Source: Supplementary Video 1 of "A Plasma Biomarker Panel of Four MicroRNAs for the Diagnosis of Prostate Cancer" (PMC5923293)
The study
The authors measure microRNAs in blood plasma from men with prostate cancer and from healthy men, then test what one of them, miR-152-3p, does in cultured human prostate cancer cells by transfecting a synthetic mimic.

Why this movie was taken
It is one of a pair (Videos 1 and 2) from the proliferation assay in LNCaP cells, comparing miR-152-3p mimic with a non-targeting negative control mimic. The caption does not say which treatment this file shows, so the treatment is unsure. Cells were plated at 15,000 per well in a 96-well plate, left for 4 hours, then transiently transfected. The movie is a single greyscale panel from an IncuCyte live-cell imager; no fluorescent marker is described. Images were taken every 2 hours for 72 hours; the printed clock runs from day 0, 0:00 to day 3, 0:25. Scale bar 300 µm.

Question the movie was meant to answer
How do the area covered by the cells and the shape of the cells behave over three days under this treatment, for comparison with the other movie of the pair?

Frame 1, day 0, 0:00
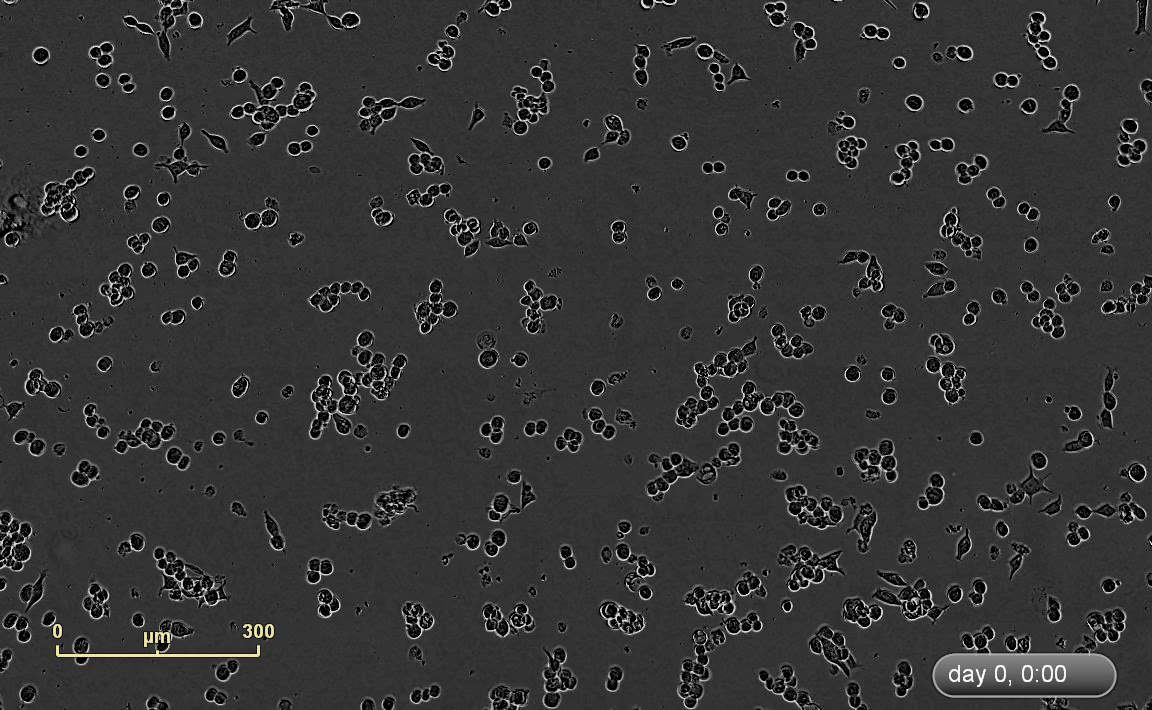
These are LNCaP cells, an androgen-responsive line from a lymph-node metastasis of prostate cancer. They are known to adhere weakly, cling to one another and divide slowly, with a doubling time of more than a day. After plating, integrins must engage the plastic and actin must push the edge outward before a cell flattens; covered area can therefore rise through spreading as well as division.

The experiment adds a small RNA duplex. A miR-152-3p mimic would load into Argonaute and repress matching messenger RNAs, with effects on growth or shape emerging only as existing proteins decay; the control mimic should lack such targets. Which one these cells received is unknown.

At clock zero, probably close to transfection, the population is still settling. Most cells are compact spheres with bright phase rims, as singles, pairs, chains and clumps, with much bare plastic between them. So many round cells at once fits recent detachment and plating far better than mitosis. A minority have already attached firmly, becoming spindle-shaped or angular with short pointed processes, often beside a clump. Some small, granular, ragged bodies are probably cells that died during handling, so they say little about the treatment.

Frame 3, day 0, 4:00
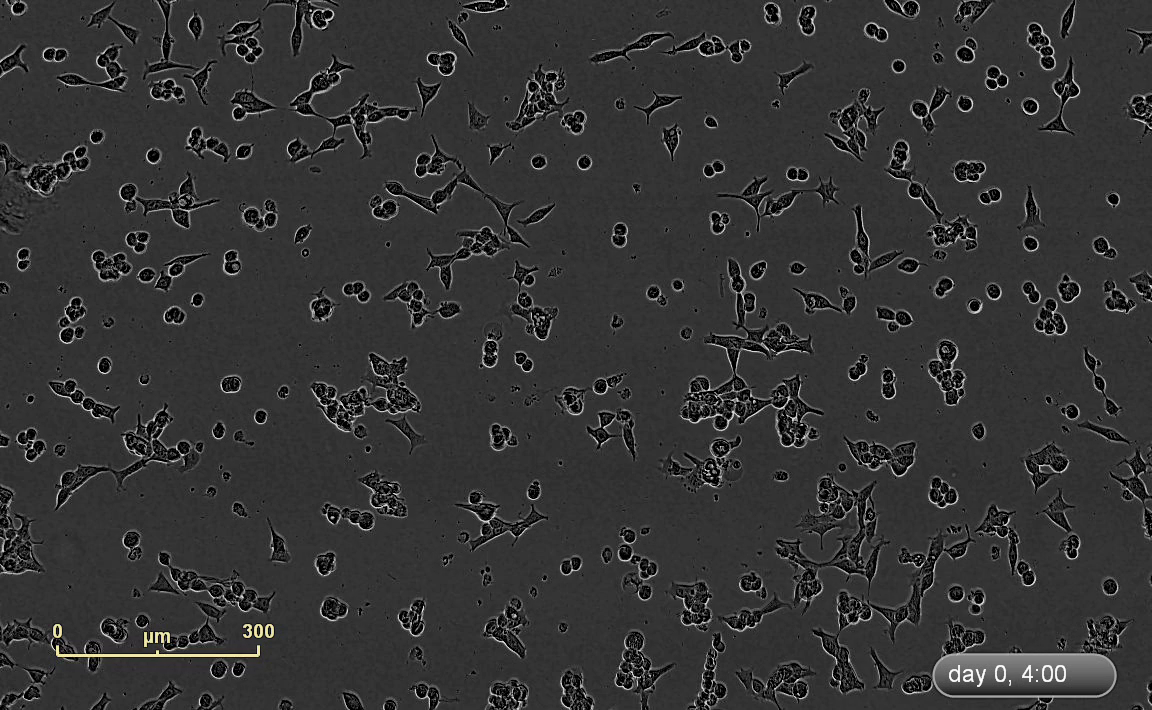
The cells are moving from merely sitting on the plastic to gripping it. Over four hours many spheres have flattened into spindle, triangular or star shapes with pointed processes, and their bright rims dim as they thin. This is probably integrin adhesions maturing while actin pushes protrusions out and myosin tension draws them into tapered arms.

Spreading is progressive but uneven. Several clumps loosen as their outer cells reach onto bare plastic, and some of these cells now touch neighbouring groups, forming branched strands where there had been separate beads. Other singles and compact clusters stay round, perhaps because they adhere weakly, cling mainly to one another, or are damaged.

Covered area is therefore rising mainly through shape change, since four hours is a small part of an LNCaP cell cycle. It is also early for a microRNA to have depleted much target protein, so this spreading says little about which mimic was given.

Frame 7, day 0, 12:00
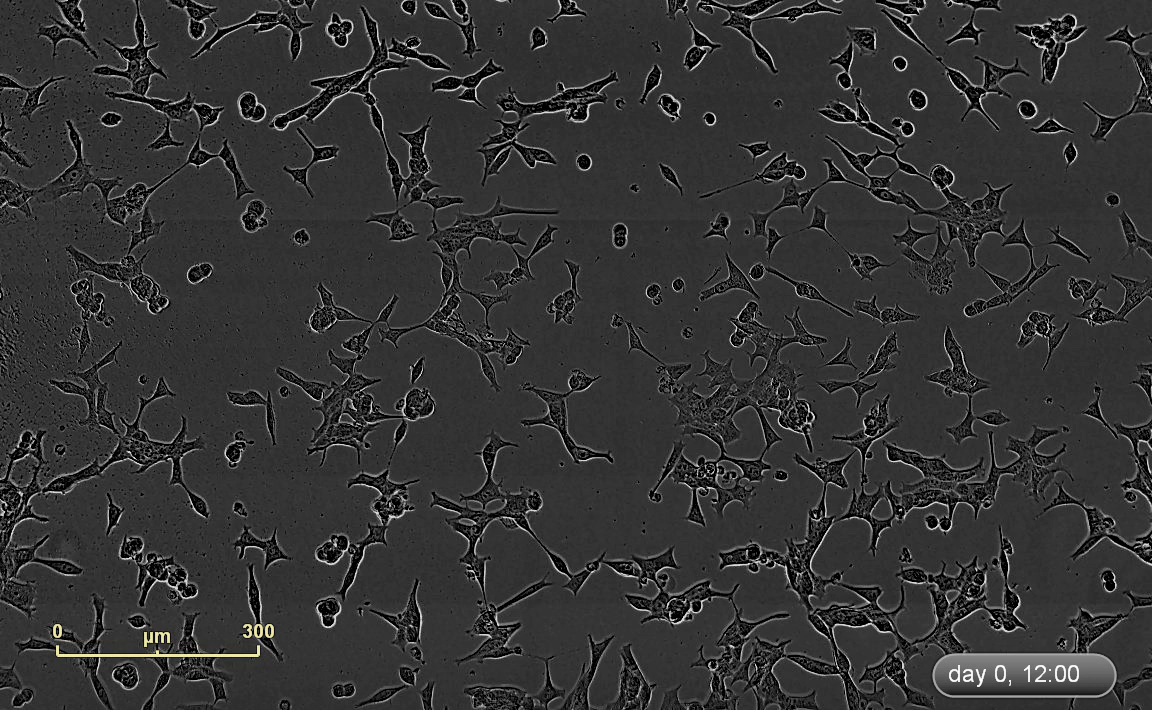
The population has largely completed its switch from suspended spheres to anchored, crawling cells. Most of the cells still round at 4:00 have since flattened, many by 8:00, so slow attachment rather than damage explains most of the laggards. A few singles and pairs stay round and fixed in place throughout; these are probably non-viable or poorly adherent.

Clumps are now unpacking: cells at their margins pull outward while those behind flatten into thin islands. One grape-like cluster drew out a star-shaped cell that moved away yet remained tied to it by a thinning process, suggesting that traction on the plastic competes with cell–cell adhesion, probably cadherin-based. Smoothly concave edges between anchored points suggest actomyosin tension across the linked cells.

After 8:00 the cells also rearrange, joining, stretching and shifting neighbours into a branched network, but spreading has not stopped: covered area climbs from about a quarter of the field at 4:00 to rather more than a third now, part of it after 8:00. Spreading and movement account for most of that gain; no clear division stands out, and the pointed shapes alone cannot identify the mimic.

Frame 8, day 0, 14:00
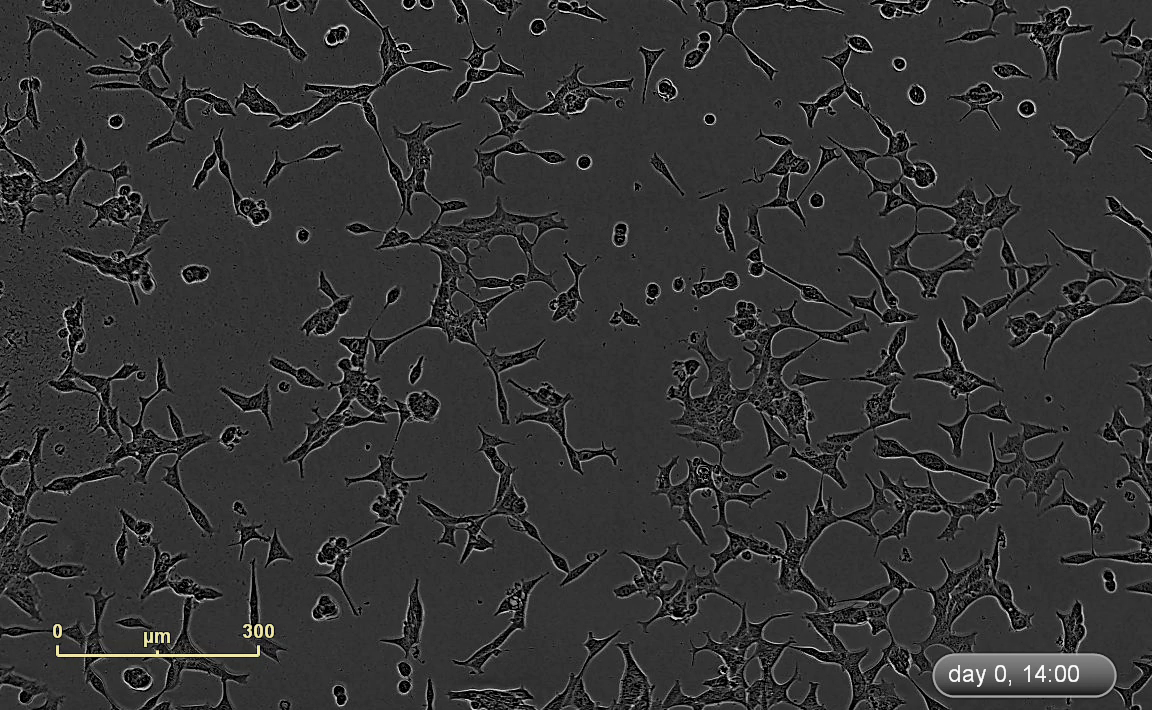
The cells keep remodelling their network, trading contacts faster than they could divide. In one crowded island, a strand that lay alongside its neighbours separates from them, stretches into linked spindles and meets a star-shaped group at its far end. Its bodies bulge between narrow necks, as expected if cells pull on their anchors while junctions hold. Two hours is enough for actin-driven protrusion and adhesion turnover to do this.

Nearby, compact clusters flatten further, their bright rims giving way to thin, granular bodies with pointed edges, while one lower group broadens into a more continuous sheet. Concave cell borders frame open spaces, consistent with tension shared through the links. A few round singles and pairs still have not moved, which strengthens the suspicion that they are poorly adherent or dying.

No division can be identified, and covered area stays near 37% of the field: cells that flatten or extend are balanced by others that contract or close up, so the first wave of spreading is levelling off. This motility is probably part of settling in and does not identify the mimic.

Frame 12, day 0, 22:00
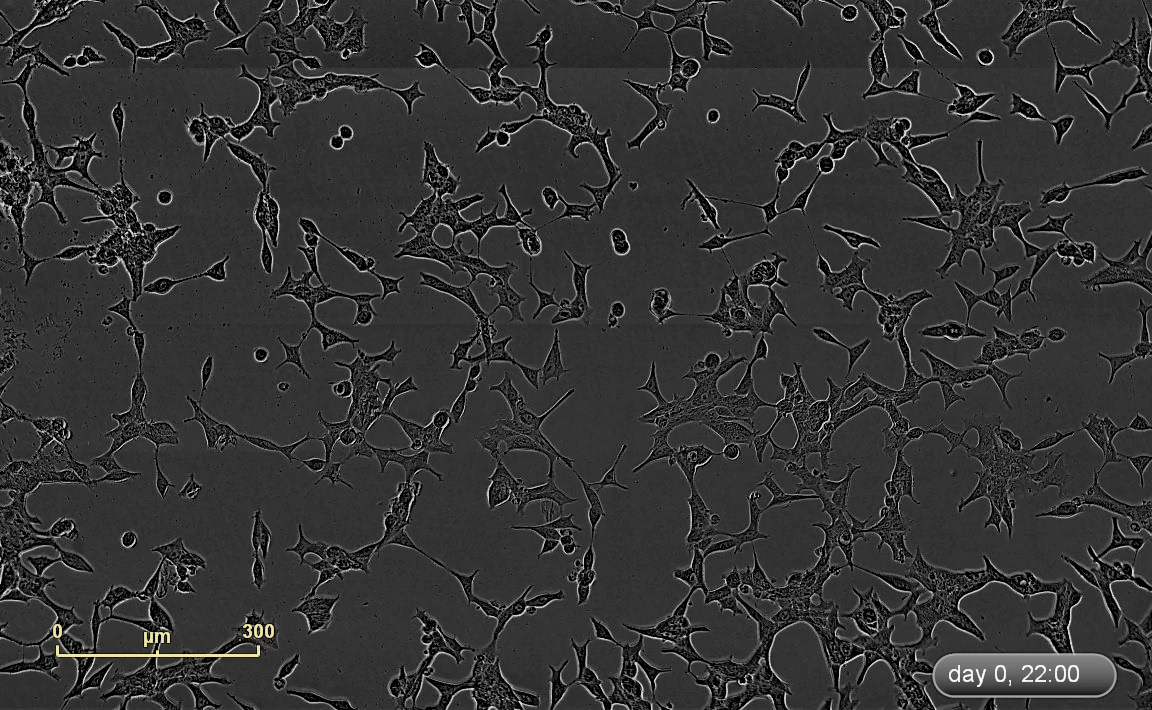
The cells are consolidating from small groups into a connected network without covering more plastic: covered area stays near 37–38% of the field for these eight hours, so rearrangement dominates over growth. The first candidate divisions appear. In an open area, a lone sphere seen at 16:00 and 18:00 becomes two equal, touching spheres by 20:00. Not far away, a lone spindle that was flat at 20:00 is replaced at 22:00 by another such pair. Both fit mitotic rounding followed by cytokinesis, the second better because that cell was clearly attached beforehand; two pairs say nothing about the treatment.

Adhesion and traction pull in opposite directions. Two separate clumps meet and compact into one dense aggregate, and an elongated chain that touches it draws up into round, piled cells, probably because its anchors released while cell–cell junctions held. Meanwhile, a spindle chain from a lower island extends step by step and links with the aggregate. A rounded doublet flattens by 16:00, then its two cells crawl apart on a thinning tether: late attachment or recent sisters could explain it.

Some fixed round cells still have not spread. Shape and motility alone still do not reveal which mimic was given.

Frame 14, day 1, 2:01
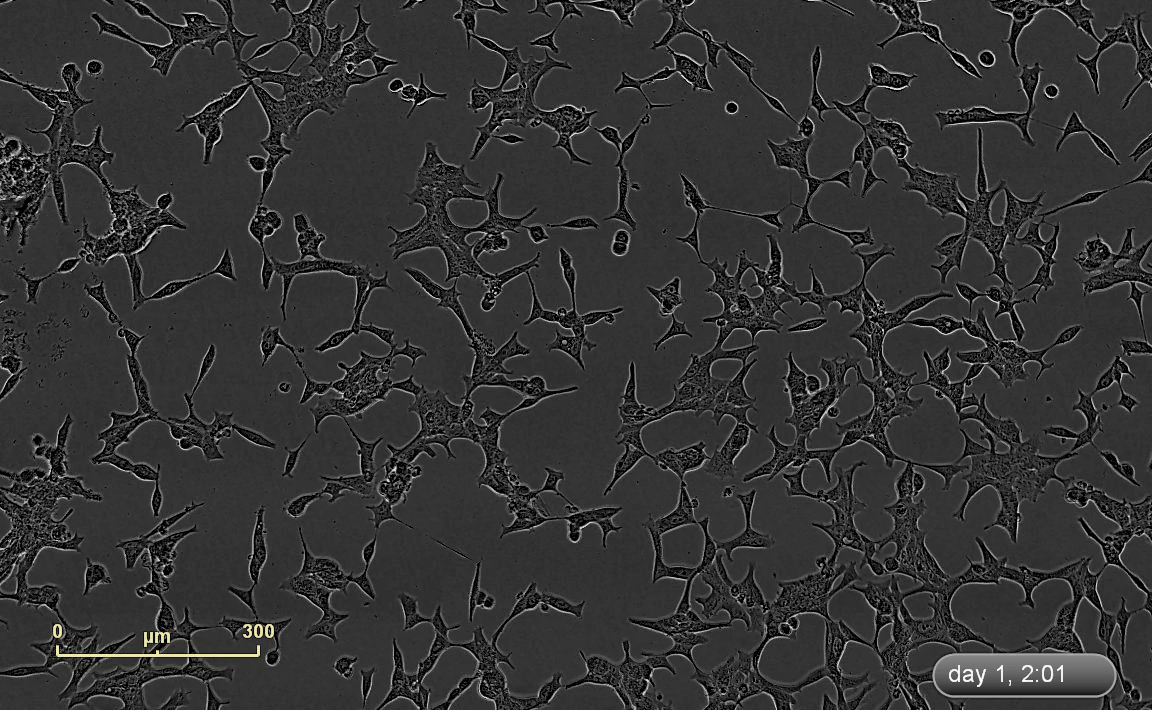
The network is now mostly trading links under tension, with covered area still near 38% of the field and little clear gain in cell number. By 0:00 a spindle chain below a dense aggregate has lost contact with it; by 2:01 the aggregate's lower arm has thinned and met a neighbouring spindle pair instead. Nearby, a branched group draws into a nearly straight cable with legs at both ends, probably actomyosin pulling across cell–cell junctions between anchored feet.

Late spreaders are still being recruited: one isolated sphere flattens by 0:00 and then extends a long process toward an island, while another stays round until 0:00, then tapers against the aggregate. Remaining round for a day therefore need not mean dying, as I suggested earlier, although several spheres still do not change.

The later of my two candidate pairs has left its spot in open plastic by 0:00 with no flattened daughters there, although a similar loose pair now lies beside an island nearby. Loosely held mitotic sisters could have been dislodged, but that division is now less certain. The treatment remains unidentifiable.

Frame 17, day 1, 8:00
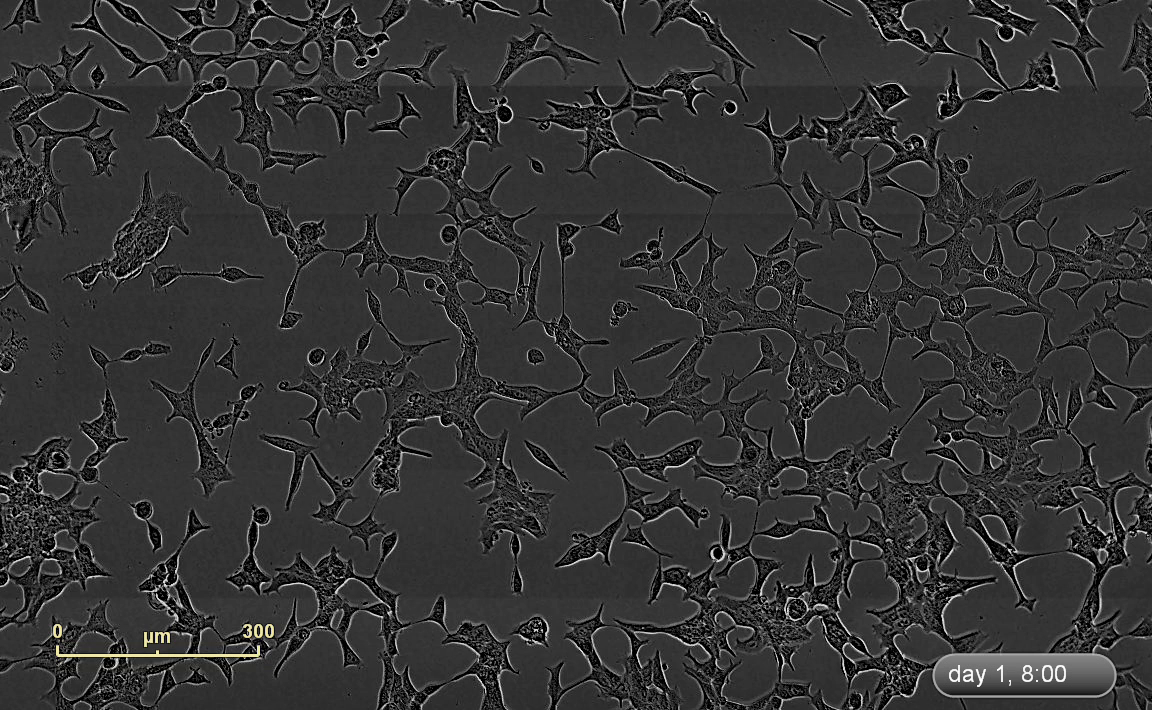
Some anchored cells have probably entered mitosis, and covered area, level at about 38% of the field since 12:00 on day 0, begins to climb and reaches about 44%. In the dense network toward the lower right, a large sphere stands at 6:00 where only flattened cells lay at 4:00; by 8:00 two smaller touching spheres occupy its place. This order fits mitotic rounding followed by cytokinesis better than my lost candidate in open plastic, though two-hour sampling misses the cleavage itself. Other large round cells appear inside attached islands, and some may also be mitotic.

Rounding has another cause too: in open plastic, a short spindle chain gives way by 4:00 to three joined spheres that compact and remain rounded at 8:00, suggesting lost anchorage.

Meanwhile the straight cable joins the central island by 4:00 and becomes a junction for further strands. A left-hand aggregate compacts, then spreads a thin margin from one end. About 30 hours in, a mimic could be acting: the paired well of Video 2, which had similar cover late on day 0, is now at about 55%. A single pair of wells and a few divisions still cannot name the treatment.

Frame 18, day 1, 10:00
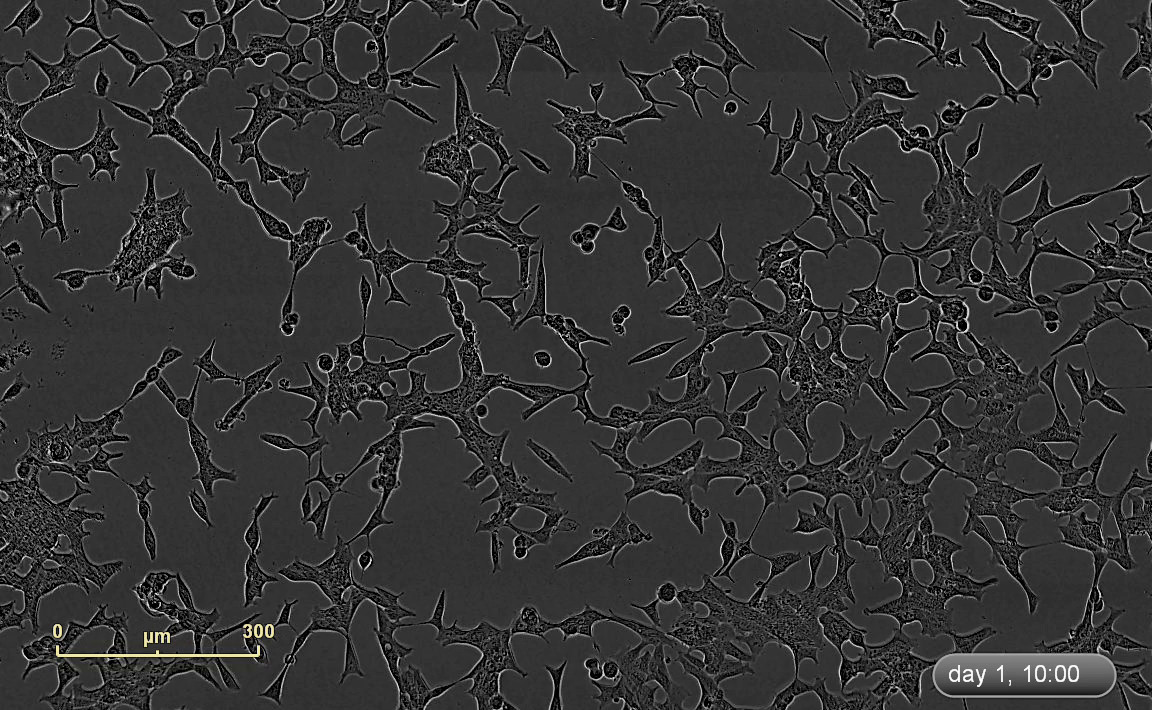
The cells are rapidly re-spreading after rounding, so roundness is often a brief state here. On the left, two spheres at the ends of spindle cells have become elongated links in their chains. In a lower-right island, a large sphere has vanished into a broad, granular sheet. Renewed adhesion with actin-driven spreading would explain both; the large sphere may also have divided between frames. Of the touching pair I proposed as sisters, only one rounded, tapering body is clear, so the other may have flattened, but that division remains unproven.

The left aggregate also flattens into a many-pointed island, and a lower strand joins the expanding sheet beside it. Elsewhere anchorage fails: in mid-field a strand loses its long tether and spheres now lie beside its remaining angular cell, probably through recoil, while the older rounded cluster nearby stays round.

Spreading and contraction thus both alter covered area, and neither identifies the mimic.

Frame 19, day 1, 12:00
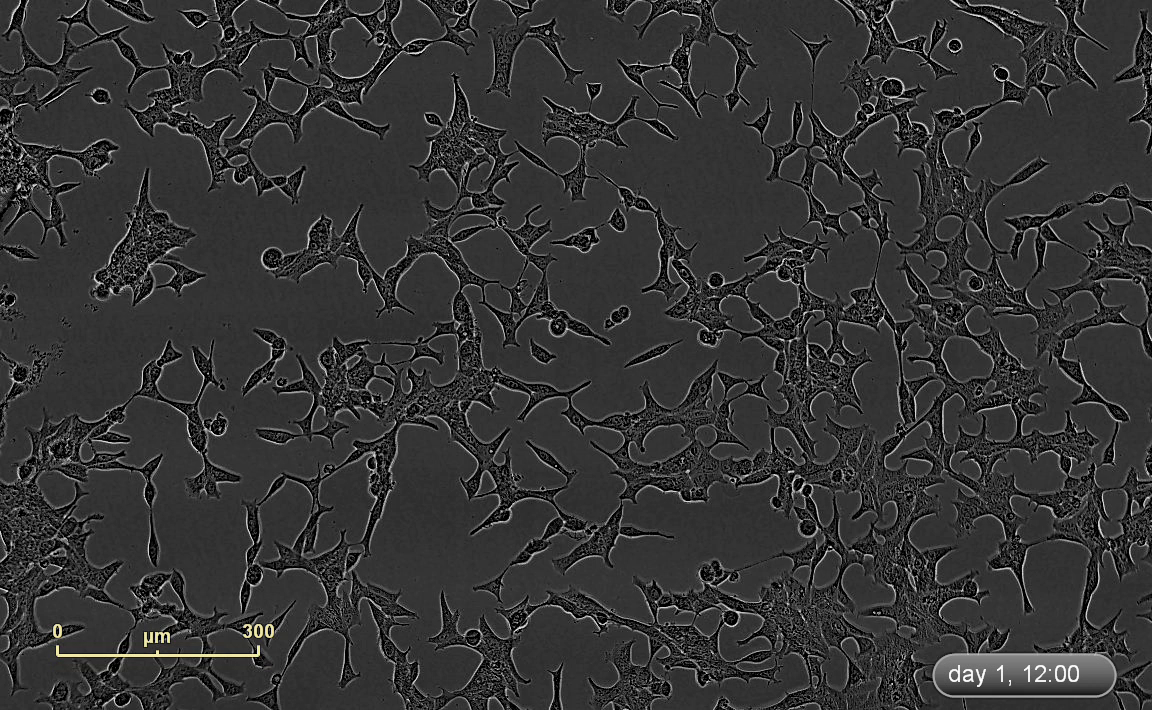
The network is breaking under its own tension. On the left, the long chain running down from the upper island parts within two hours, and its halves end up on opposite sides of bare plastic. The upper cells bunch into broad, angular bodies; the lower cells lose their downward leg, and the thin tether to the group beside them is replaced by direct contact. A cell junction or anchor probably failed, letting actomyosin shorten both halves, followed by re-spreading where adhesions held. The large sphere at the lower half's free end could be a cell that lost its anchor or one entering mitosis.

The left aggregate loses its side arm too, while round cells at its lower margin give way to a star-shaped cell. In mid-field, the spheres beside the angular cell have largely flattened into an elongated group, so recoil there was reversible; the neighbouring doublet stays round.

Other large spheres in attached islands are possible mitoses, but I cannot confirm sister pairs. Covered area is mostly being redistributed.

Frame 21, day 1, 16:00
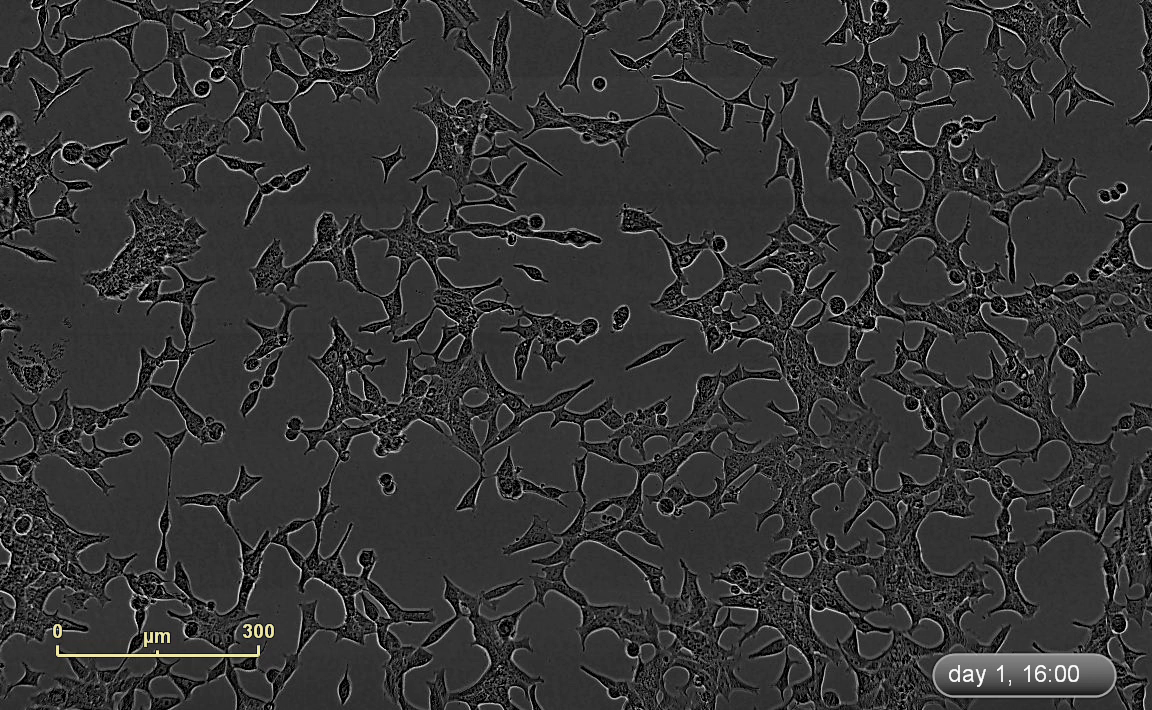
The cells are still cycling between stretching, losing anchorage and re-spreading. On the left, the large sphere at the broken chain's end gives way to a broad margin by 14:00, then an angular cell stands there with bare plastic beside it. It has therefore probably re-spread; I cannot tell whether it divided. Nearby, the left aggregate's star-shaped cell reaches the strand below and bridges the two groups.

The central island's lower leg stretches to another island by 14:00. By 16:00 it is gone, leaving rounded cells beneath the island and a doublet in open plastic, which suggests that an overstretched anchor or junction failed and the cells recoiled.

Toward the lower right, a smooth-edged gap opens and then narrows as cells spread along its upper border. Several large spheres now stand along the strand above; some may be mitotic, but no sister pair is certain. Forty hours allows time for a microRNA effect, yet this turnover cannot reveal which mimic was given.

